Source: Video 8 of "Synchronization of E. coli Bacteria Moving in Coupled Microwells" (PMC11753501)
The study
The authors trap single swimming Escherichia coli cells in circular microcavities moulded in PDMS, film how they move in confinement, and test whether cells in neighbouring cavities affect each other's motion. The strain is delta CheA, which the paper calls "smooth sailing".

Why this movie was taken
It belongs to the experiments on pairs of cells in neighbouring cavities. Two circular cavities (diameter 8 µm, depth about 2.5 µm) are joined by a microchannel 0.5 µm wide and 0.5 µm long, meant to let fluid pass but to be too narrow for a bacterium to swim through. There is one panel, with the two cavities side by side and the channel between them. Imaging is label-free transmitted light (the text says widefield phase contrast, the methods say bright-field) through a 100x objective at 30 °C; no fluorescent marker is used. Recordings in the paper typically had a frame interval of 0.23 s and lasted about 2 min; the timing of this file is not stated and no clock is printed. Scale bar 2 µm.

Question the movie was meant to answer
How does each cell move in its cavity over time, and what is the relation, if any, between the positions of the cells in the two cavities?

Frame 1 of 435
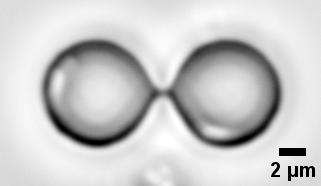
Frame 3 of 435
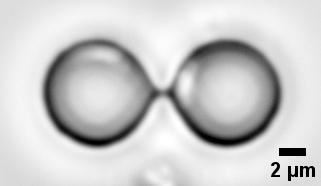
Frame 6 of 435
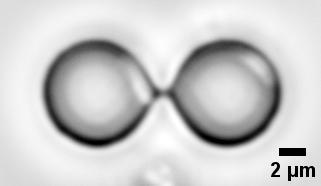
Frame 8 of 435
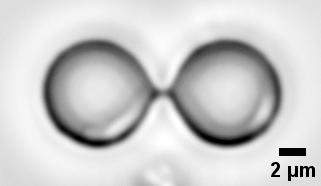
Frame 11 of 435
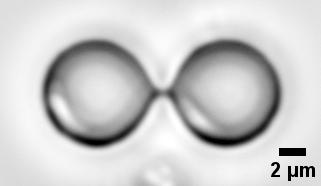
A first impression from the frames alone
Intermittent alignment with full phase slips instead of steady locking. Seen: the cells stay within about an eighth of a turn over roughly frames 6-67, 155-204 and 268-344, and the right cell laps the left between these spells. Summary measurement: 46% of frames fall within an eighth of a turn, against 25% with no preference. Inference: two oscillators of slightly different speed, coupled too weakly to lock, would hold and slip like this. Two independent swimmers with random stalls could also do so, and reordering this pair's drift at random gave as much alignment in about 2-6% of trials, so one pair is weak evidence.

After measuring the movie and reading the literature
Paired bacteria hold step, then slip
Two bacteria circling in joined cavities stay roughly in step for several laps and then lose step, as the paper already names and plots for this same movie; this one pair cannot by itself prove that the cells feel each other.

First, what could not be tested. There is one slipping pair, no blocked channel and no speed-matched unconnected pair in the movies opened. Whether these cells feel each other is therefore not settled here.

The observation itself holds, in 1 of 1 pair. Both cells circle clockwise along their walls, about ten frames per lap, and were followed in all 435 frames. The right cell gains 2.64 laps. The pair spends 47% of frames within an eighth of a turn of being in step, and 3 of 3 named spells are real, with 90-100% of frames in that window. Tracker settings barely matter. The spells are not flat: the right cell creeps ahead by about a quarter lap in each, and some slow stretches are out of step. Near the end, at frames 377-389, the right cell tilts and stalls and the phase runs backward by 0.46 lap.

The evidence on coupling is mixed. For it: shuffling speeds or drift gives this much in-step time in about 1% of trials, and simulated pairs reach the observed concentration in 5% of runs without coupling but 51-77% with the paper's coupling. Against it: shifting one track in time matches it in 18% of shifts; two cells from different movies align more strongly (R 0.53 against 0.41); and drift does not measurably depend on phase difference, though that test also misses the hold in S9. The unconnected pair S7 differs too much in speed to lock under any coupling in the paper's table, so it is a weak control. Most support for coupling comes from the paper's histograms sharpening with shorter channels.

I earlier said that the large slips coincide with stalls or tilts. A count narrows this: of 5 large steps, 3 have a tilted or end-on frame in the slowed cell, no better than chance (p 0.19), and 2 have none. Only 226-238 and 377-389 are clear. The backward step is too large for the noise measured earlier in the movie but not for the noise the SI quotes.

The finding is in the source paper. The caption names phase slips, the abstract mentions them, and Fig. 3b plots a trace that matches mine at 0.23 s per frame, with the same explanation. Noise-driven slips between unlike oscillators are also known in Chlamydomonas flagella. What remains is a caution: the plotted trace ends near frame 360, and one pair is compatible with both readings.

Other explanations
1. Independent swimmers of nearly equal speed with random slowing, about 38%. For: time-shifted and artificial pairs often align as well; even the S9 hold is reproduced by shuffled speeds in 19-41% of trials, because its two cells have nearly equal mean speeds (shuffling keeps those, so coupling-made matching is not counted). Against: in-step time near 1% under shuffling; the paper's channel-length trend.

2. Slips triggered by posture changes (tilt, end-on), as a special mechanism, about 10% and not exclusive with the others. For: 2 clear cases, 226-238 (3 flagged frames) and 377-389 (8 flagged frames), seen by eye too. Against: only 3 of 5 large steps have any flagged frame in the slowed cell, 0 in frames 75-87 and 336-348, while 32% of all windows contain a flag; chance of 3 or more of 5 is 0.19. Some right-cell flags at 352-368 may be debris.

3. Shared slow points on the wall, about 5%. Against: ranking the angles leaves R at 0.41.

4. Tracking or encoding artefact, below 2%. Against: stable to settings and matches the published trace.

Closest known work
PMC11753501 (source; opened): same movie, same plot, same explanation. What is left: my statistical cautions and the unplotted last 75 or so frames.

PMC3973360 (opened, passages): Chlamydomonas flagella locked in phase with slips from noise in weakly coupled oscillators of different frequency. Same: hold-and-slip and its explanation. Differs: two flagella of one cell, and one flagellum speeds up during a slip.

PMC4528573 (abstract only): Volvox metachronal waves with periodic phase defects.

Nothing biological is left as new.

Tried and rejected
- My earlier claim that the large slips coincide with stalls and posture events: withdrawn as a general statement. An objective list gives 5 large steps, 3 with a posture flag, at chance, and any slip needs some cell to change speed.
- Drift against phase difference: misses the visible hold in S9, so not counted.
- S7 as a null: its mismatch is about 0.69 rad/s at 0.23 s per frame, above every k in Table 1 (0.13-0.38), so it could not lock even if coupled.
- Speed correlation over 40 frames: 0.35 in S8 but 0.22 in unconnected S7; not decisive.
- Forward steps as evidence of a special mechanism: simulations at k = 0.26 give one as large in 30-89% of runs.
- S9 after about frame 315: second body. Debris over the right cavity near 325-370: reduced by a running median. Other swimmers in or over the left cavity near 399-404 and 434-435 may affect the 405-417 step.

